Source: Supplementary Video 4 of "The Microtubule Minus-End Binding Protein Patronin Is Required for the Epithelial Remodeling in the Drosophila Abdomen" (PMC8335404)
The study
The authors ask what the microtubule minus-end binding protein Patronin does in histoblasts, the small diploid cells that form the adult Drosophila abdominal epidermis and replace the large polyploid larval epidermal cells (LECs). They use live imaging of pupae and mosaic tissue with clones homozygous for patronin[ey05252], a hypomorphic allele.

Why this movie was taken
To follow histoblasts in abdominal segment A3 in tissue containing mutant cells. Nuclei carry Histone-mRFP (red); GFP (green) labels the patronin mutant cells. The related still figure outlines a border between histoblasts and LECs, and a group of wild-type cells. The paper does not explain the strong green in the large cells. Single merged panel, confocal time-lapse; 30 frames, printed clock 1 to 59 min, so about 2 min apart. The paper's migration movies were taken at 24-29 h after puparium formation. Scale bar 10 µm. The direction of the dorsal midline is not marked.

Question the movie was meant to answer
How do histoblasts in tissue containing patronin mutant cells move over about an hour?

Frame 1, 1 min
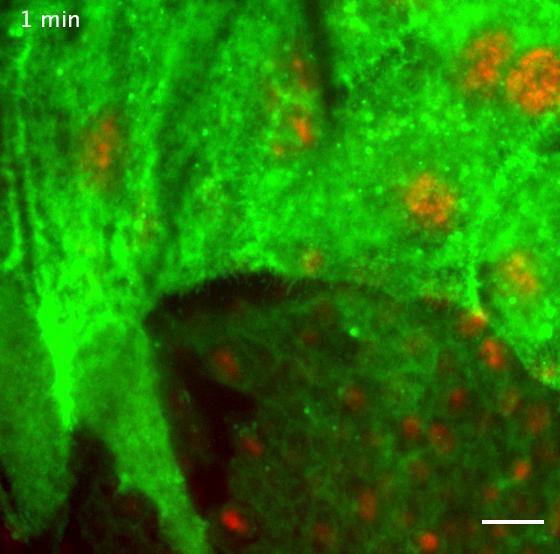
The abdominal epidermis is caught mid-replacement, with two cell populations sharing one sheet. The larval epidermal cells (LECs) are polyploid, and their histone-labelled nuclei are roughly 8-10 µm wide. The diploid histoblasts are packed into a nest below them, with nuclei of about 3-4 µm. In normal pupae, histoblasts proliferate, then spread as a cohesive sheet with protrusions at their leading edge, while LECs constrict apically, extrude and are cleared. Patronin protects microtubule minus ends and helps organise non-centrosomal arrays, so reducing it could weaken the polarity, shape or protrusions that this movement needs. The movie asks whether the sheet still advances.

At the start, the nest meets the LECs along a continuous curved border, where the LEC edge carries fine bristle-like fringes. Much of the nest has weak, uneven GFP, suggesting mutant cells, whereas the nearly GFP-free area along its flank may be the wild-type group, though out-of-focus tissue could also look dark. The strong GFP in LECs is unexplained, so I would not read their genotype from it. Beside the nest, LECs are drawn into long, tapering shapes, and one nearby nucleus is elongated, probably because the tissue is under tension or being squeezed. A single frame cannot show movement.

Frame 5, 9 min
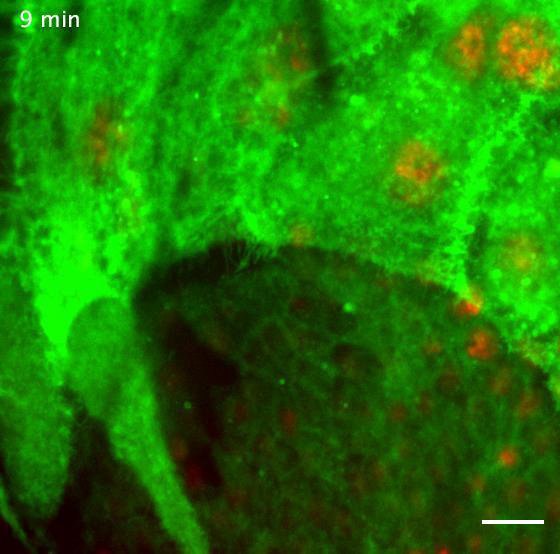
The histoblast nest is advancing into LEC territory and dividing as it goes. Near its base, one histoblast's chromatin is a single compact bright mass at 1 min, splits in two by 3 min and lies about 7 µm apart by 5 min, so these cells migrate and complete anaphase together. The middle of the border shifts about 5 µm over 8 min, and LEC nuclei beyond it travel about as far in the same direction, so the LECs are displaced rather than visibly compressed. They need not be passive: elsewhere LECs crawl on their own apical lamellipodia (PMC3314956). Trackable histoblast nuclei move roughly 2-5 µm, and one LEC nucleus at the flank even less. Unequal motion argues against pure drift, but some whole-tissue movement could contribute.

The fringe on the LEC edge is dynamic: short bristles become thin, partly bundled GFP-filled fibres several micrometres long, reaching over the dark nest margin. They could be filopodia or retraction fibres left as the LEC edge withdraws; their lengthening while the border recedes slightly favours the latter.

At the flank, the bright LEC tail retracts by about 10 µm beside a rounded neighbouring lobe, probably through contraction or lost attachment. Fading histoblast nuclei likely left focus, so their loss is not evidence of death.

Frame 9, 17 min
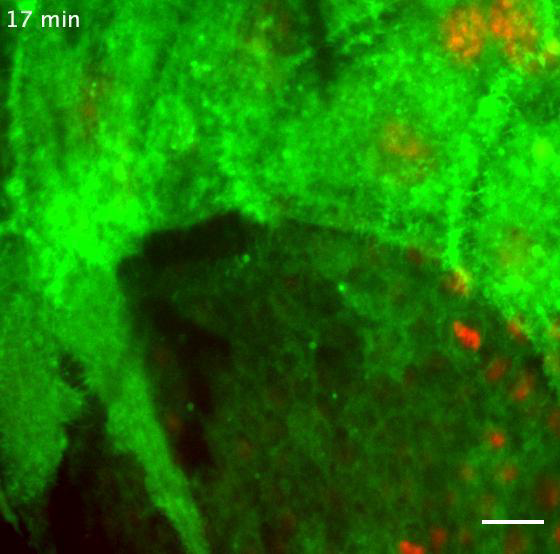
The nest keeps advancing while at least one of its histoblasts appears to divide. Near the front, one histoblast's histone signal goes from a broad nucleus to a lobed mass and then, by 15-17 min, to a compact bright bar. This fits chromosome condensation and a metaphase plate better than death, although only chromatid separation would confirm it.

The border moves another 4-5 µm, and the nearest LEC nucleus and the LEC-LEC junction move about as far. Trackable histoblast nuclei move roughly 3-4 µm, so the two populations still travel largely together, and pushing by the nest cannot be separated from pulling by the LECs.

The LEC fibres shorten and vanish, leaving a GFP bead that stays nearly fixed as the edge recedes. This strengthens the retraction-fibre reading; the bead is probably a detached fibre tip. The sharply outlined GFP-free strip they crossed could be wild-type cells or a gap.

At the flank, the bright LEC tail withdraws about another 10 µm, and the paler lobe beside it probably spreads into the vacated space.

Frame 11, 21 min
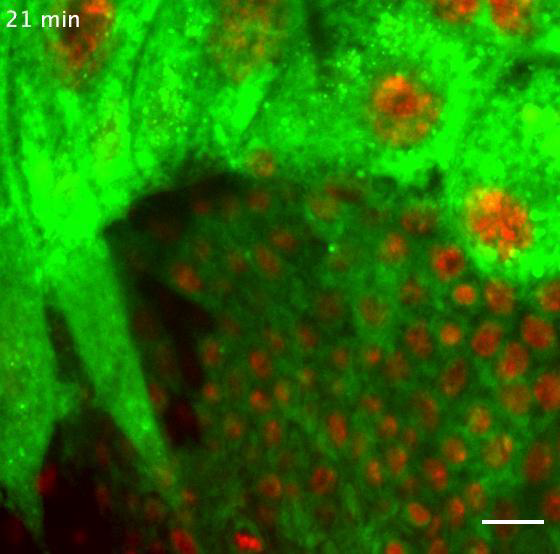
The histoblast nest is still advancing together with the LECs, and the division near its front has probably been completed. At 19 min, two small, bright, rounded histone masses about 8 µm apart flank the former plate's expected position, on an axis roughly perpendicular to the plate. They persist at 21 min, which fits sister nuclei after chromosome segregation, although anaphase itself was not captured.

The sudden appearance of many nuclei at 19 min reflects a focal shift. Across the same step, a LEC nucleus and the LEC edge over the GFP-poor strip advance about 5-6 µm and many histoblasts 2-5 µm, several times the usual 2-min step, while the bead left by the LEC fibre moves less than 1 µm. A simple field shift is therefore unlikely; the recording probably paused for some minutes that the clock omits, or the new focal plane cuts a tilted sheet elsewhere. From 19 to 21 min, within a similar plane, the border, LEC nuclei and many histoblast nuclei move about 1-2 µm the same way, again suggesting coupled displacement.

Faint nuclei now lie in the GFP-poor strip under the LEC edge, favouring GFP-negative, probably wild-type, histoblasts over an empty gap there; darker flank patches remain ambiguous. The densely nucleated nest also supports the view that earlier fading was loss of focus rather than cell death.

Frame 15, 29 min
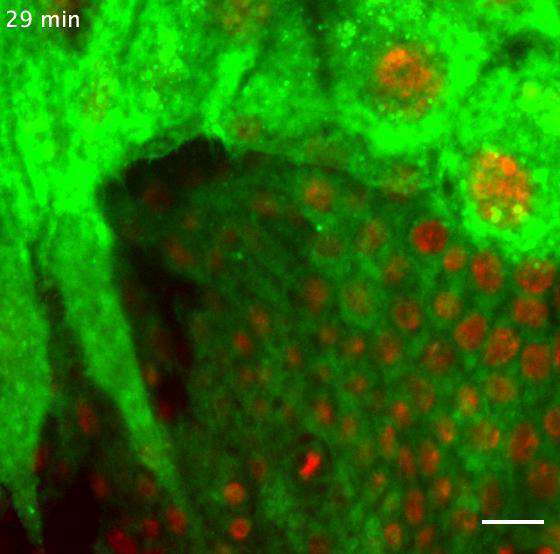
The nest keeps advancing while its cells divide. Near the base of the nest, one histoblast holds a metaphase plate at 23 min; by 25 min two compact chromatin masses lie either side of the plate's plane and then separate to about 6-7 µm, so this division clearly reached anaphase. A second histoblast condenses its chromatin and forms a plate by 27 min. It is still in metaphase at 29 min, in a rounded cell outline, so division continues within the moving sheet.

LEC nuclei, and histoblasts in the GFP-poor wedge and along the border, move about 5-6 µm, while most mutant histoblasts deeper in the nest move about 3-4 µm the same way. That difference follows position as well as GFP, so it cannot be read as a mutant lag.

The LEC edge over the wedge withdraws steadily, and fine fringes reappear by 29 min, again favouring retraction fibres, although focus may sharpen them. A GFP bead where the earlier fibre ended reappears by 27-29 min within about 1 µm of its former site, while a brighter, separate bead in the nest travels about 4 µm with the cells. The fixed bead is probably LEC membrane stuck to the overlying cuticle, with histoblasts passing beneath: in other pupae, LEC retraction fibres attach apically above the advancing histoblasts (PMC3314956).

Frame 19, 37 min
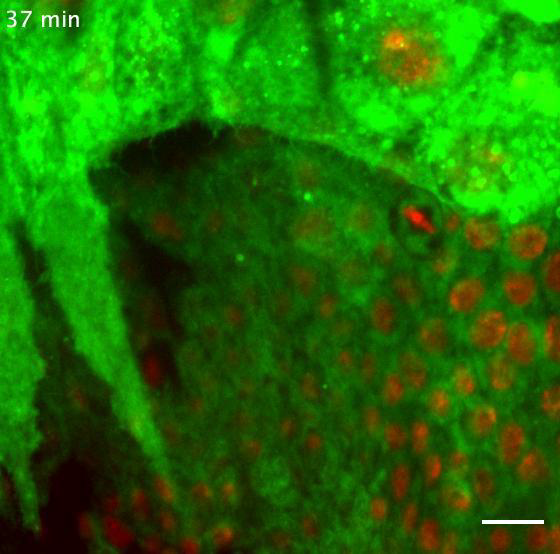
The nest keeps advancing as divisions continue, now right at its front. The histoblast seen in metaphase at 29 min has separated its chromatids by 31 min, with masses 6-7 µm apart that then dim. Beside the LEC border, another histoblast condenses its chromatin and forms a plate by 33 min. Its plate tilts until roughly parallel to the border, probably as the spindle rotates; it has not reached anaphase by 37 min. This GFP-positive cell still rounds up and aligns its chromosomes despite probably reduced Patronin.

Histoblast nuclei travel about 3-6 µm and the central border about 4 µm. The bright bead carried in the nest moves about 5 µm, but the bead left by the earlier LEC fibre moves less than 1 µm, so the cells are moving past a fixed point rather than drifting with the whole field. One flank LEC tip barely moves, while the other flank LEC tail withdraws about 5 µm.

One LEC nucleus beside the border loses about two thirds of its histone signal among ring-like vesicles. The histoblasts next to it and the neighbouring LEC nucleus dim little, so a field-wide focal shift is not enough. This LEC may be sinking or tilting out of the plane, or beginning to be cleared; its GFP-bright body remains, and no extrusion is seen.

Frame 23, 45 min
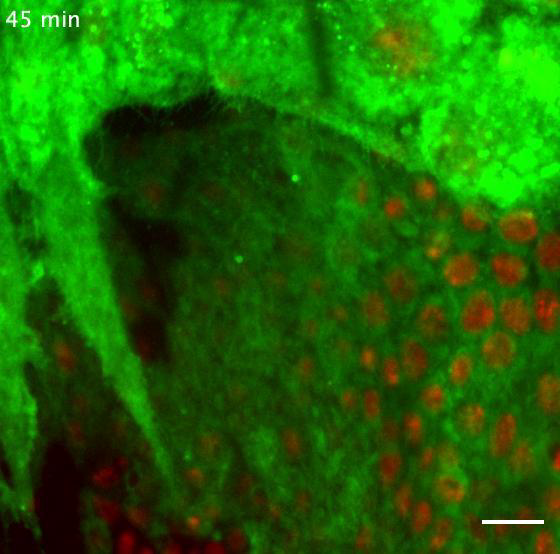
The nest keeps advancing, and the dividing histoblast at its front finishes mitosis without leaving the sheet. Its plate splits by 39 min and its chromatids separate roughly perpendicular to the LEC border, reaching about 8 µm apart at 41 min. By 45 min, two rounder, broader nuclei lie about 6 µm apart, probably as chromatin decondenses and the daughters settle. This GFP-positive cell therefore completes chromosome segregation despite probably reduced Patronin; cytokinesis is not resolved.

Trackable histoblast nuclei advance about 2-4 µm and the central border about 4 µm, but the clearest LEC nucleus moves only about 2 µm. This weakens the earlier picture of equal, coupled displacement; the LEC may be deforming locally. A dim nucleus between the two flank LECs moves about 6 µm while the LEC tail beside it stays nearly in place, suggesting that histoblasts slide past or beneath LECs.

Over the GFP-poor wedge, the LEC edge again withdraws and trails fine fibres, as expected of retraction fibres.

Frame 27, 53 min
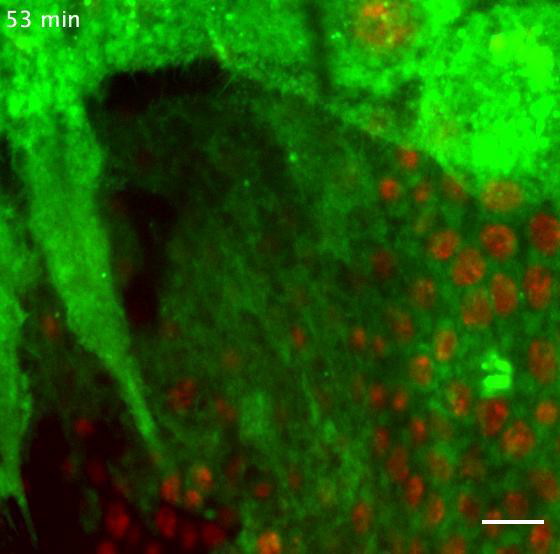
The histoblast nest advances again, and this time the LECs beyond it keep pace. Most trackable histoblast nuclei move about 4-6 µm, and the clearest LEC nucleus moves about 4-5 µm the same way, so its lag in the last interval was temporary. That nucleus brightens again, but the LEC nucleus that faded earlier beside the border stays faint while histoblasts next to it remain bright. Its loss is therefore not a brief flicker; whether this LEC has left the focal plane or is being cleared is unresolved.

At the nest's base, more nuclei of GFP-negative, probably wild-type, histoblasts come into view. Neighbouring GFP-positive nuclei move about 4-6 µm, so mutant cells show no obvious lag, though pulling by neighbours could mask a defect within individual cells. The dim nucleus between the flank LECs advances about 6 µm while the neighbouring tail withdraws roughly 4-5 µm. Over the GFP-poor wedge, the LEC edge recedes about 5-7 µm, still trailing fine fibres.

By 53 min, a paired, bar-like GFP structure appears within the nest. Its shape recalls anaphase, but without a clear histone signal or a preceding plate, its identity is uncertain.

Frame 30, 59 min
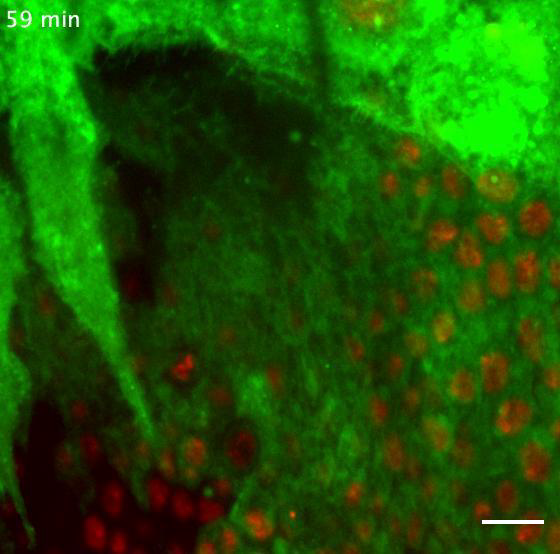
The histoblast nest advances to the end, but its front slows on one side only. Where it meets the LEC carrying the faded nucleus, border nuclei move only about 1-2 µm in 6 min, while deeper ones move about 2-5 µm. There the rear is probably closing up on the front, perhaps because that LEC resists. Over the GFP-poor wedge, the LEC edge still recedes about 3 µm and nearby cells move 3-4 µm. GFP-negative nuclei at the base move about 3-5 µm, much like their GFP-positive neighbours, so a mutant lag is still not evident.

Beside the flank LEC tail, a histoblast condenses its chromatin from a speckled nucleus into a compact, irregular bright clump by 57-59 min. Nearer the base, another GFP-positive histoblast swells into a large, rounded cell with a nucleus about 6-7 µm across, probably approaching mitosis. Given the earlier divisions, mitotic entry is likelier than pyknosis for the first, but no anaphase is seen in either. The tail itself barely withdraws, although the dim nucleus between the flank LECs moves about 3 µm.

The paired GFP bars vanish by 55 min without leaving daughter nuclei, so they were probably not anaphase chromosomes. GFP-poor tissue broadens at the front, perhaps through a focal shift.

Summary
Histoblasts replace larval epidermal cells (LECs) while both remain in one epithelium, so nest advance and LEC withdrawal must be matched. From 1 to 59 min, the central border moved about 30 µm, and the LEC edge over the GFP-poor wedge receded about 38-40 µm. Some 5-6 µm of the wedge value came in one abrupt step at 17-19 min, when focus also changed and the recording may have paused. Either side of that step, the wedge edge receded at about 0.6 µm/min, and from 19 min histoblasts moved at about 0.5 µm/min. GFP beads left behind by LECs stayed almost fixed, so most of this is real tissue movement rather than field drift. Visible LEC nuclei were displaced similarly, with a brief lag at 37-45 min. Pushing by histoblasts, pulling by LECs and active LEC migration, known from other pupae (PMC3314956), cannot be separated. One flank LEC tail collapsed by 17 min, while others thinned and withdrew slowly as a dim nucleus between them moved past.

The nest kept proliferating. Divisions were clear at 1-5, 23-25, 27-31 and 33-45 min and probable at 17-21 min; one or two more histoblasts probably approached mitosis by 57-59 min. Front nuclei on one side slowed at 53-59 min while deeper ones kept moving. One LEC nucleus beside the border faded from 33 min and stayed faint while adjacent histoblasts did not, so that LEC may have sunk out of plane or begun to be cleared. No extrusion or histoblast death was convincingly seen.

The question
The movie answers this partly. Histoblasts in the mosaic tissue move cohesively and persistently toward the LECs, as the border at 1, 17, 29, 45 and 59 min shows. GFP-positive, mutant cells are carried forward without breaking ranks. At 53-59 min, GFP-negative, probably wild-type, nuclei at the base and nearby GFP-positive ones both moved about 4 µm, giving no obvious mutant lag, though only about a dozen nuclei could be compared.

The paper's companion tracking movie (Supplementary Video 5, genotype not stated in its caption) shows histoblasts travelling about 23 µm in 58 min, or 0.4 µm/min. The mosaic sheet is no slower than that. This does not show that migration is normal: the control is unmatched, neighbours may pull or push mutant cells, the allele is hypomorphic, focus shifts limit tracking, and histoblast protrusions are not resolved.

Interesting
First, the withdrawing LEC edge trails fine fibres (1-13, 29-59 min). One left a GFP bead that moved less than about 2 µm from 13 to 49 min, while a separate bead in the nest travelled over 20 µm with the cells; another nearby bead stayed put from 49 to 59 min. Retraction fibres attached above the histoblasts, probably to the pupal cuticle, have been described in LECs (PMC3314956) and fit this well. I am fairly confident of retraction fibres; the cuticle attachment is a guess that z-stacks or loss of the apical adhesion protein Piopio would test.

Second, LECs ahead of the nest move with it, whereas flank tails lag and thin. Force may pass through the front junctions while histoblasts slide past or beneath flank cells, or front LECs may crawl ahead themselves. The unequal motion is clear, but its cause is uncertain; laser cuts in LECs or at the border, with z-stacks, could separate pulling, pushing, crawling and sliding.

Third, GFP-positive histoblasts segregate chromosomes during migration, one roughly perpendicular to the border (39-41 min) after its plate tilted. In cultured fly cells, Patronin depletion gives short spindles (PMC6469034), so residual Patronin may suffice here. Segregation is well supported, but oriented division is not; spindle angles and mitotic timing in null and wild-type clones would test both.

